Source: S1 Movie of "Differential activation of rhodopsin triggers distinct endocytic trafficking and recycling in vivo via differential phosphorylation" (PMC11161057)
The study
The authors use the major Drosophila rhodopsin, Rh1, as a model G-protein-coupled receptor. They tag Rh1 or arrestin with fluorescent proteins and ask how activation by different wavelengths of light affects the handling of the receptor in photoreceptors of living flies.

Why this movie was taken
It accompanies the basic description of tagged Rh1 under continuous green light (530–560 nm). It shows the compound eye of a live, immobilised late-stage pupa (white-eyed background, dark-adapted at least 60 min beforehand) expressing Rh1-mCherry; no other mutation is mentioned. Grey level reports Rh1-mCherry fluorescence. The eye is an array of repeated units (ommatidia), each with photoreceptors R1–R8; Rh1 is made in R1–R6. Each photoreceptor has a rhabdomere, an organelle of densely packed membrane; these form a trapezoid in each ommatidium. Single panel, upright fluorescence microscope, water-immersion lens. The caption gives one image every 20 s for 4 min, but the file has only 9 frames, so exact frame times are unsure. No clock or scale bar is visible.

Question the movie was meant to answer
Where is the Rh1-mCherry signal in the photoreceptors, and does its distribution or brightness change over minutes of green light?

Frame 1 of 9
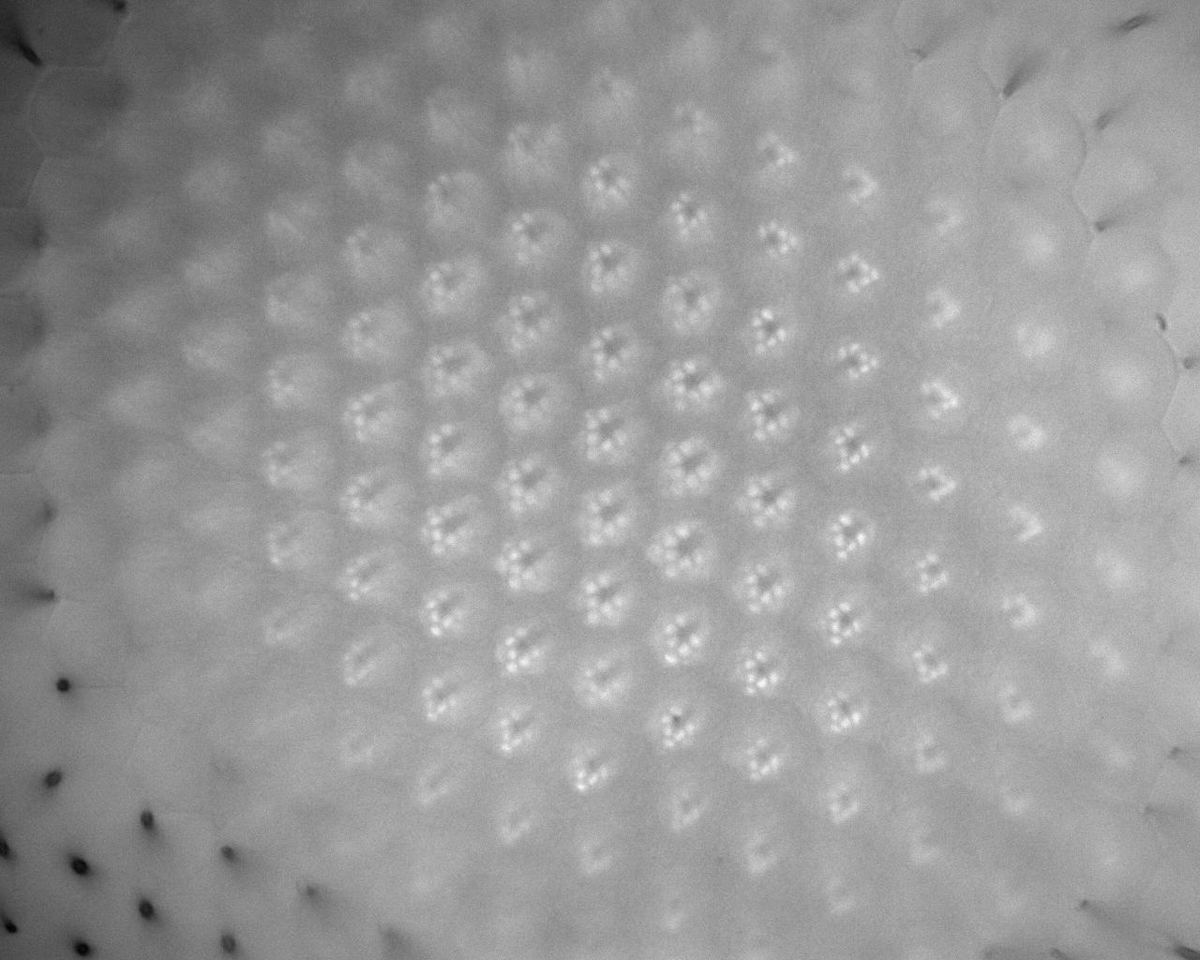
The photoreceptors hold Rh1-mCherry mainly in their rhabdomeres at the start of the movie. In the in-focus ommatidia it forms clusters of up to six bright dots around a darker centre, as expected if R1–R6 carry the receptor while the central R7/R8 rhabdomere and the extracellular space between rhabdomeres do not. Each rhabdomere is a stack of microvilli packed with Rh1 and the phototransduction machinery. A weaker haze surrounds the dots; it may include receptor in the cell bodies, but out-of-focus light also contributes, so it cannot yet be called an internal pool. Toward the eye's edges the clusters blur, most likely because the curved eye leaves the focal plane rather than because those cells lack Rh1.

From other work, blue light converts Rh1 (absorption peak about 480 nm) into active metarhodopsin (about 560 nm), which binds arrestin and can be endocytosed, while longer wavelengths drive it back to rhodopsin [PMC4571949; PMC2633617]. Green light at 530–560 nm can be absorbed by both forms, so it can activate Rh1 while also returning metarhodopsin to the inactive state, and it excites mCherry as well. The experiment therefore asks whether minutes of this light leave Rh1 in the rhabdomeres, move it into the cell body or dim it. After dark adaptation most Rh1 is probably inactive, though imaging light has already reached it, and one frame cannot show any response.

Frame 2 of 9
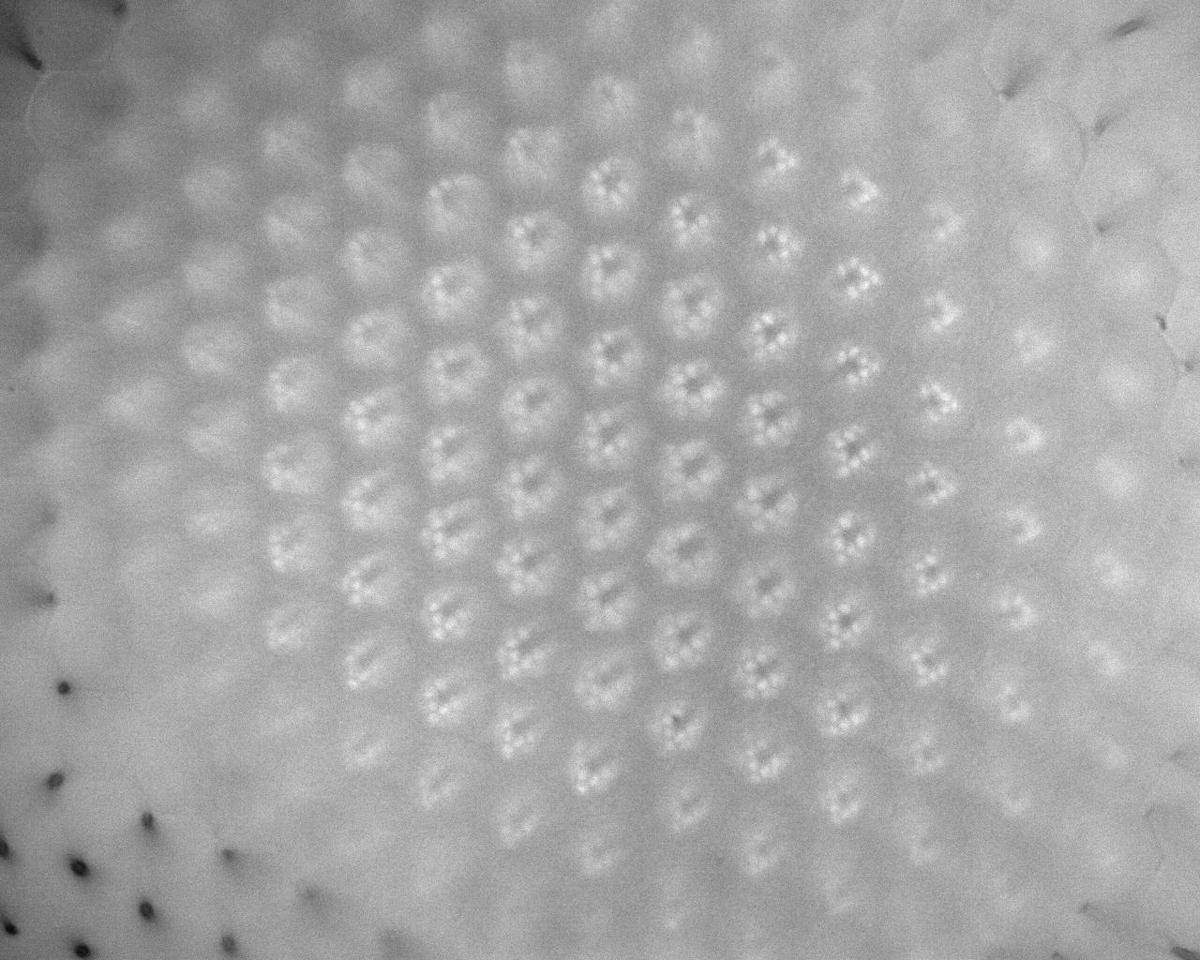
The R1–R6 rhabdomeres stand out less from the photoreceptor tissue around them, so either Rh1-mCherry has begun to leave the microvilli or its rhabdomeric signal is fading. In the in-focus ommatidia the contrast of the dots against their immediate surroundings, relative to the local signal, falls by about a fifth, and Rh1-mCherry haze fills more of each ommatidium. Faint extra spots begin to show just outside the rhabdomere dots in about half of these ommatidia. The dark centre persists but narrows slightly, as haze spreads over it.

Movement into the cell bodies would fit internalisation of light-activated Rh1, and the extra spots could be the first receptor-carrying vesicles, though they are too faint to identify. Focus is unlikely to be the main cause: the marginal bristles stay about as sharp, and because the eye is curved, different ommatidia sample different depths, yet even the sharpest dots anywhere in the eye have softened. Grain is coarser at a similar overall grey level, which suggests mCherry bleaching with rescaled display, so absolute brightness cannot be compared and rhabdomeric bleaching remains an alternative. Most rhabdomeres still hold visible receptor. Redistribution is therefore possible but not yet shown.

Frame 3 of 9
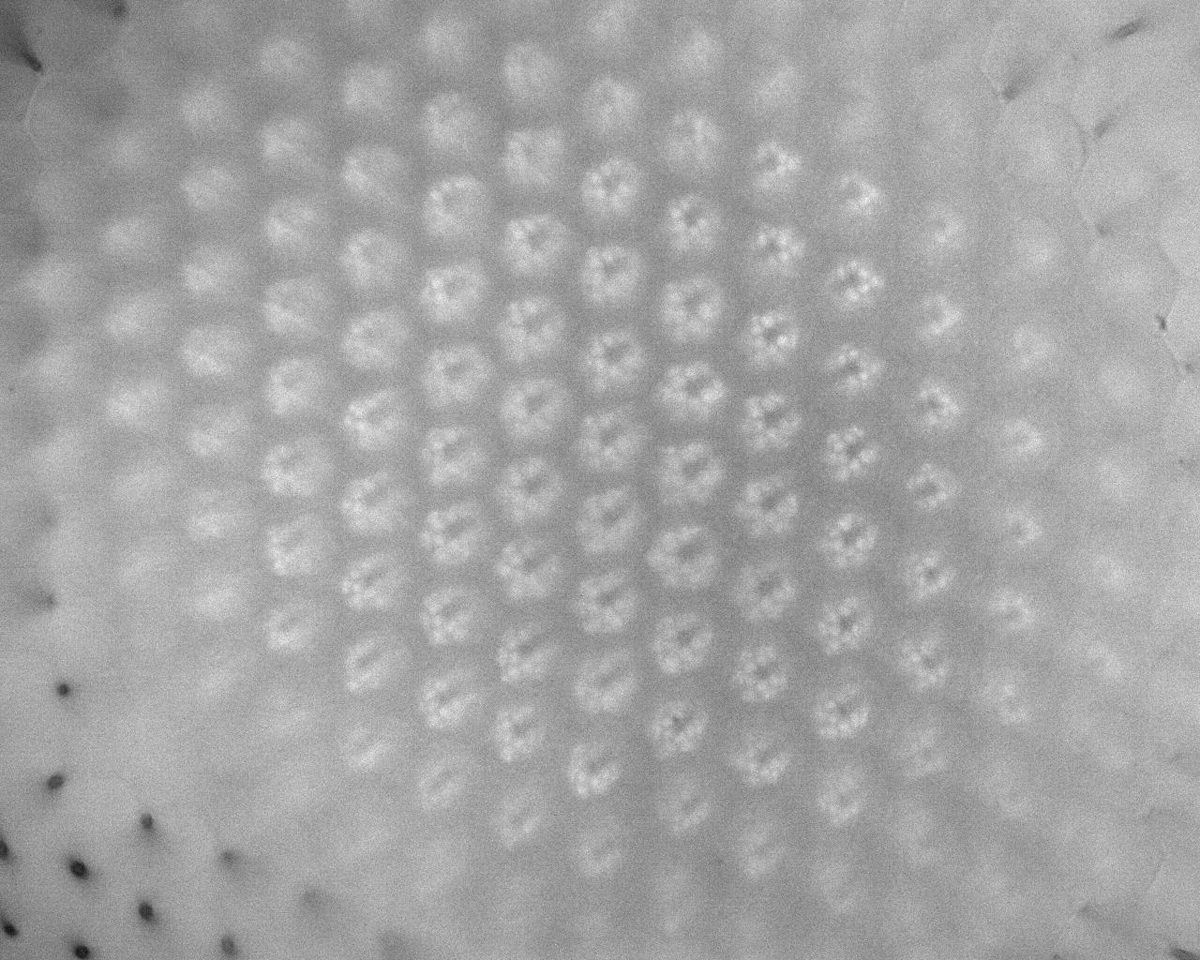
The R1–R6 photoreceptors continue the change begun in the last interval: Rh1-mCherry stands out less in the rhabdomeres relative to the cell bodies, with dot contrast now about a third below its starting value. In central ommatidia the separate dots merge further into a grainy ring, while the whole photoreceptor cluster reads as a filled disc against darker surroundings. The dark centre remains but is smaller and less dark, as haze, possibly out-of-focus light, spreads over it.

The new event is that small bright spots outside the original rhabdomere dots now show in most of these ommatidia, more numerous and brighter against the haze than in the last frame. They lie toward the outside of the cluster, where the cell bodies are. Focus explains this poorly, because the marginal bristles look almost unchanged and no ommatidium at any depth on the curved eye keeps its initial crisp dots. A small tilt or drift may still contribute, since clusters become clearer toward one edge and fainter toward the opposite one.

The pattern fits green light activating some Rh1, which is then probably taken up from the microvillar bases and gathered into endosomes. Preferential bleaching of the rhabdomeric mCherry, unmasking a pre-existing cell-body pool, could look similar, and the growing grain is consistent with continued bleaching under rescaled display.

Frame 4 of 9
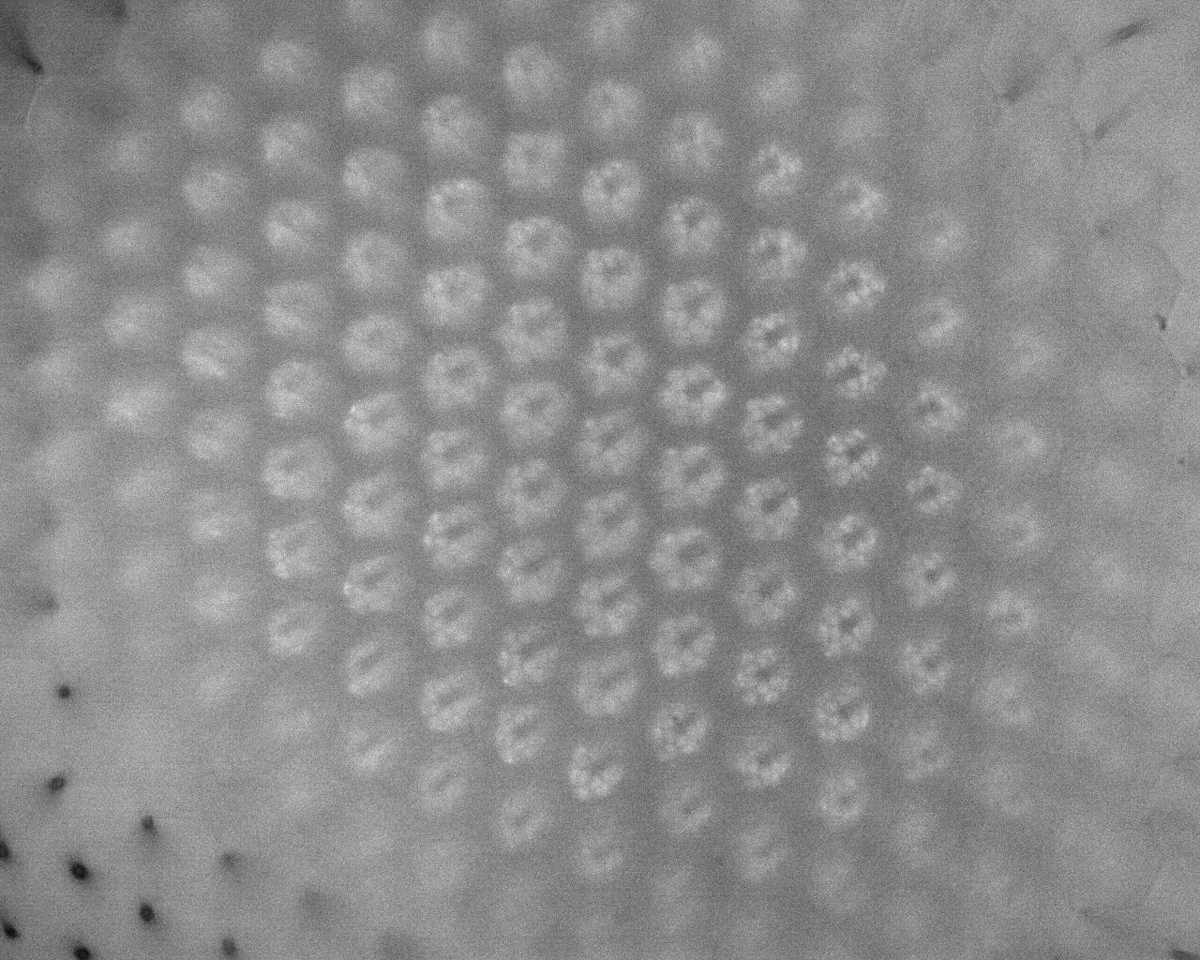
The R1–R6 photoreceptors continue to lose the contrast between rhabdomeres and cell bodies, with Rh1-mCherry now spread more evenly across the outer part of each ommatidium. Rhabdomere dots have about half their starting contrast, and clusters that still showed separate dots in the last frame now look more like broad, mottled rings around a narrower dark core. This fits continued uptake of light-activated Rh1 from the microvilli into the cell bodies, more gradual than a sudden release.

Small bright spots outside the original rhabdomere dots now appear in nearly all central ommatidia, many at the outer rim of the cluster, away from the core that rhabdomeres face. Close to half were already present in the last frame, far more than grain would give by chance, and the rest are newly visible. They could be endosomes loading with receptor while the rhabdomeres lose it.

The whole field is darker, including the margin with no resolved photoreceptors, so this dimming cannot be read as Rh1 degradation; bleaching, fading autofluorescence or display scaling could cause it. Slight drift remains, and preferential bleaching of rhabdomeric mCherry is still not excluded.

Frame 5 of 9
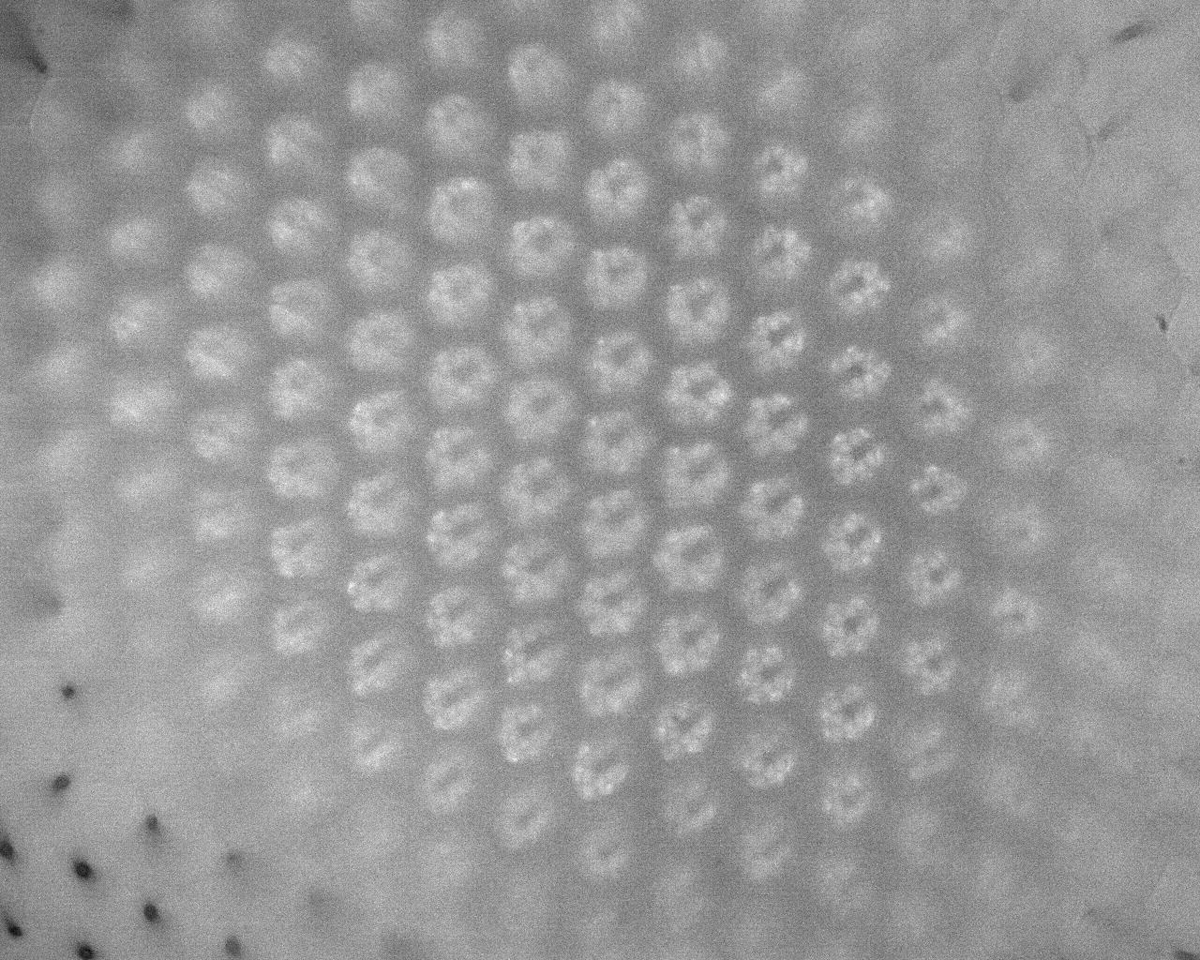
Rh1-mCherry distribution in R1–R6 changes little over this interval: the receptor stays spread in a broad, mottled ring around the dark core, with no return of crisp rhabdomere dots in the central ommatidia. Rhabdomere contrast still edges down, but by much less than in the earlier intervals. The shift out of the rhabdomeric pattern has therefore slowed, or most of the change visible at this resolution has already happened.

The small bright spots outside the rhabdomeres remain in nearly all central ommatidia. Most reappear in the same places within their cluster, even though the eye has drifted slightly, so they are more than camera noise. This strengthens the case for receptor-containing endosomes in the cell bodies. They could still be other fixed structures, and no spot is seen leaving a rhabdomere.

The field is slightly brighter again, background included, while the grain keeps growing. A lamp or display change is therefore part of the brightness swings, and neither steady receptor loss nor bleaching can be read from the grey level. Continued green light probably keeps activating some Rh1, but this pause alone cannot show whether uptake and return are balanced.

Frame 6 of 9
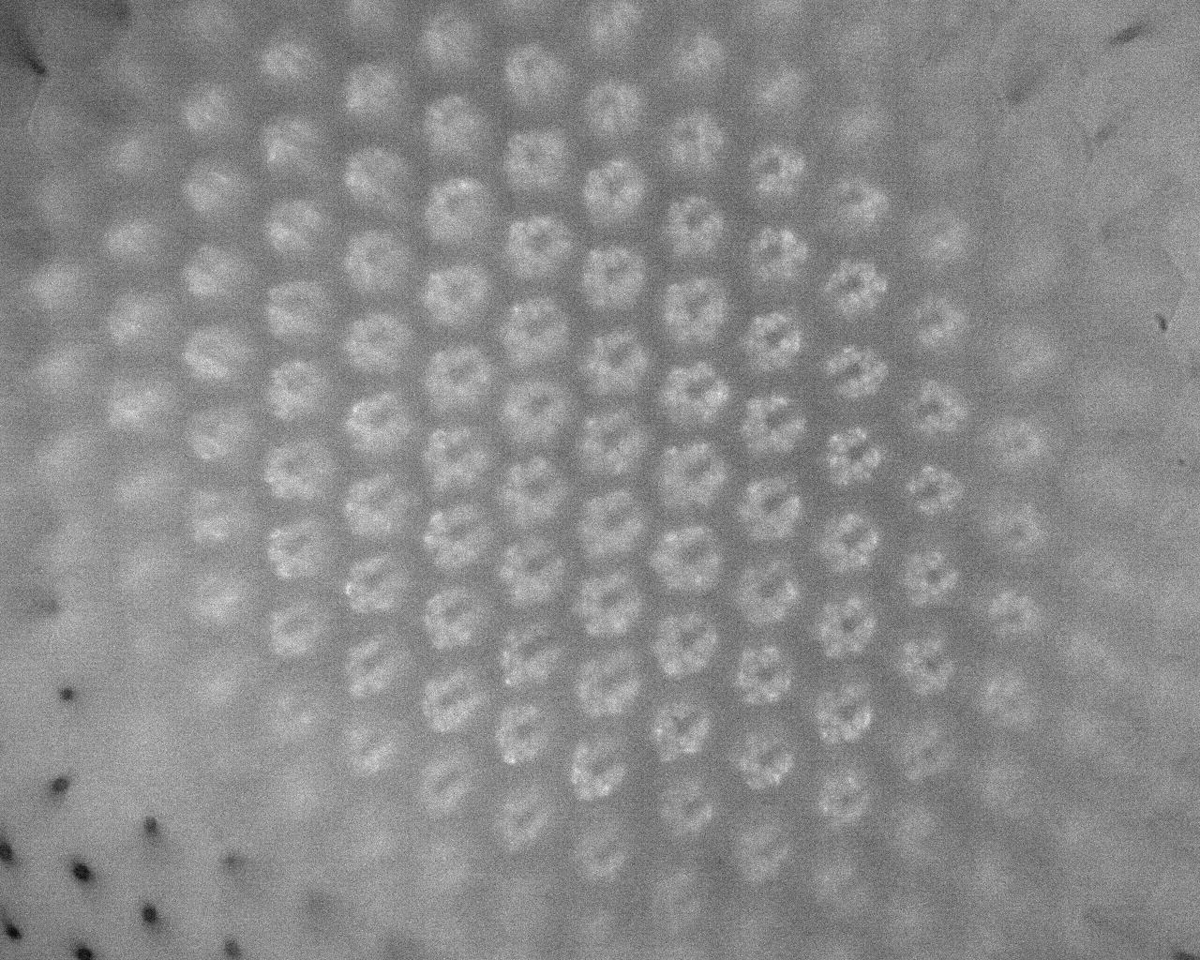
R1–R6 keep the Rh1-mCherry distribution they had in the last frame, so the plateau now spans two intervals. The receptor signal still forms a broad, mottled ring around the dark core in central ommatidia. Rhabdomere dots have neither sharpened again nor faded further beyond the grain. Most of the redistribution visible at this resolution therefore came early in the green-light exposure.

Several bright spots at the outer rims of central clusters persist again, moving with the eye's slight drift. This supports real structures in or beside the cell bodies. Receptor-loaded endosomes are a reasonable guess, but the spots show no movement or clear growth that would demonstrate trafficking.

The darker field includes tissue without resolved photoreceptors, so it gives no evidence of Rh1 degradation. A plateau could mean that uptake has slowed, perhaps because green light also returns metarhodopsin to rhodopsin, or that uptake and removal now balance. Rhabdomeric bleaching that has largely run its course also remains possible.

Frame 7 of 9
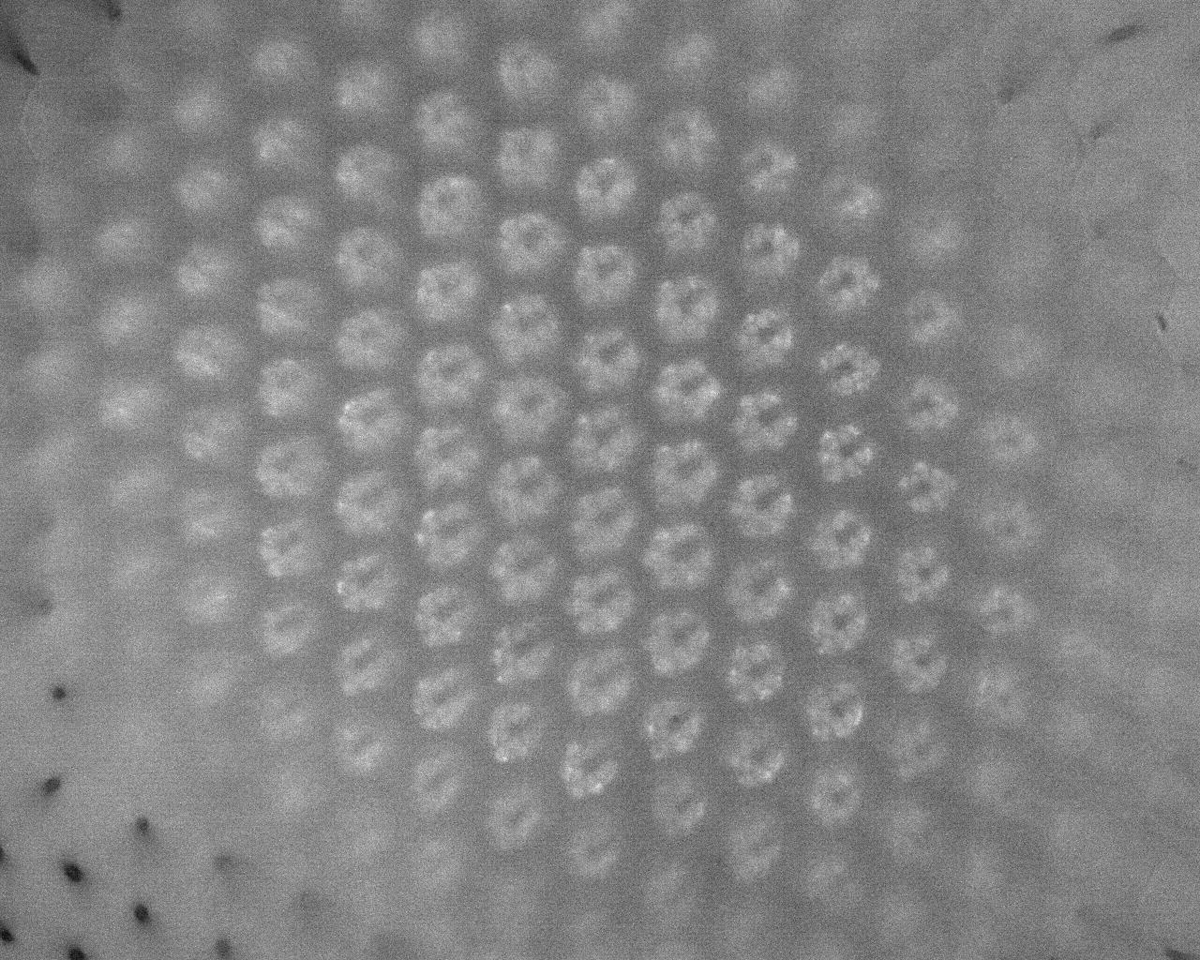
R1–R6 keep the Rh1-mCherry distribution of the last two frames: a broad outer ring, with no sign of the receptor returning to crisp rhabdomere dots. The rhabdomeres are not empty, since the original dot positions still stand out faintly, with a little under half their starting contrast and no measurable change over this interval. The dark core, which includes the extracellular space between rhabdomeres as well as the R7/R8 rhabdomere, keeps the same size and depth in the central ommatidia. The plateau therefore continues, with receptor signal shared between rhabdomeres and the surrounding cell bodies.

The eye has drifted by about a tenth of an ommatidial spacing, and small differences in how clearly single rings resolve are better explained by this than by renewed uptake.

Most of the small bright spots around the rhabdomeres travel with their ommatidia and do not visibly move within the cells. They are plausibly endosomes carrying Rh1, but their origin is still unseen. A stable pattern could mean that uptake is balanced by return or removal, that photoconversion of metarhodopsin back to rhodopsin has limited uptake, or that rhabdomeric bleaching has slowed.

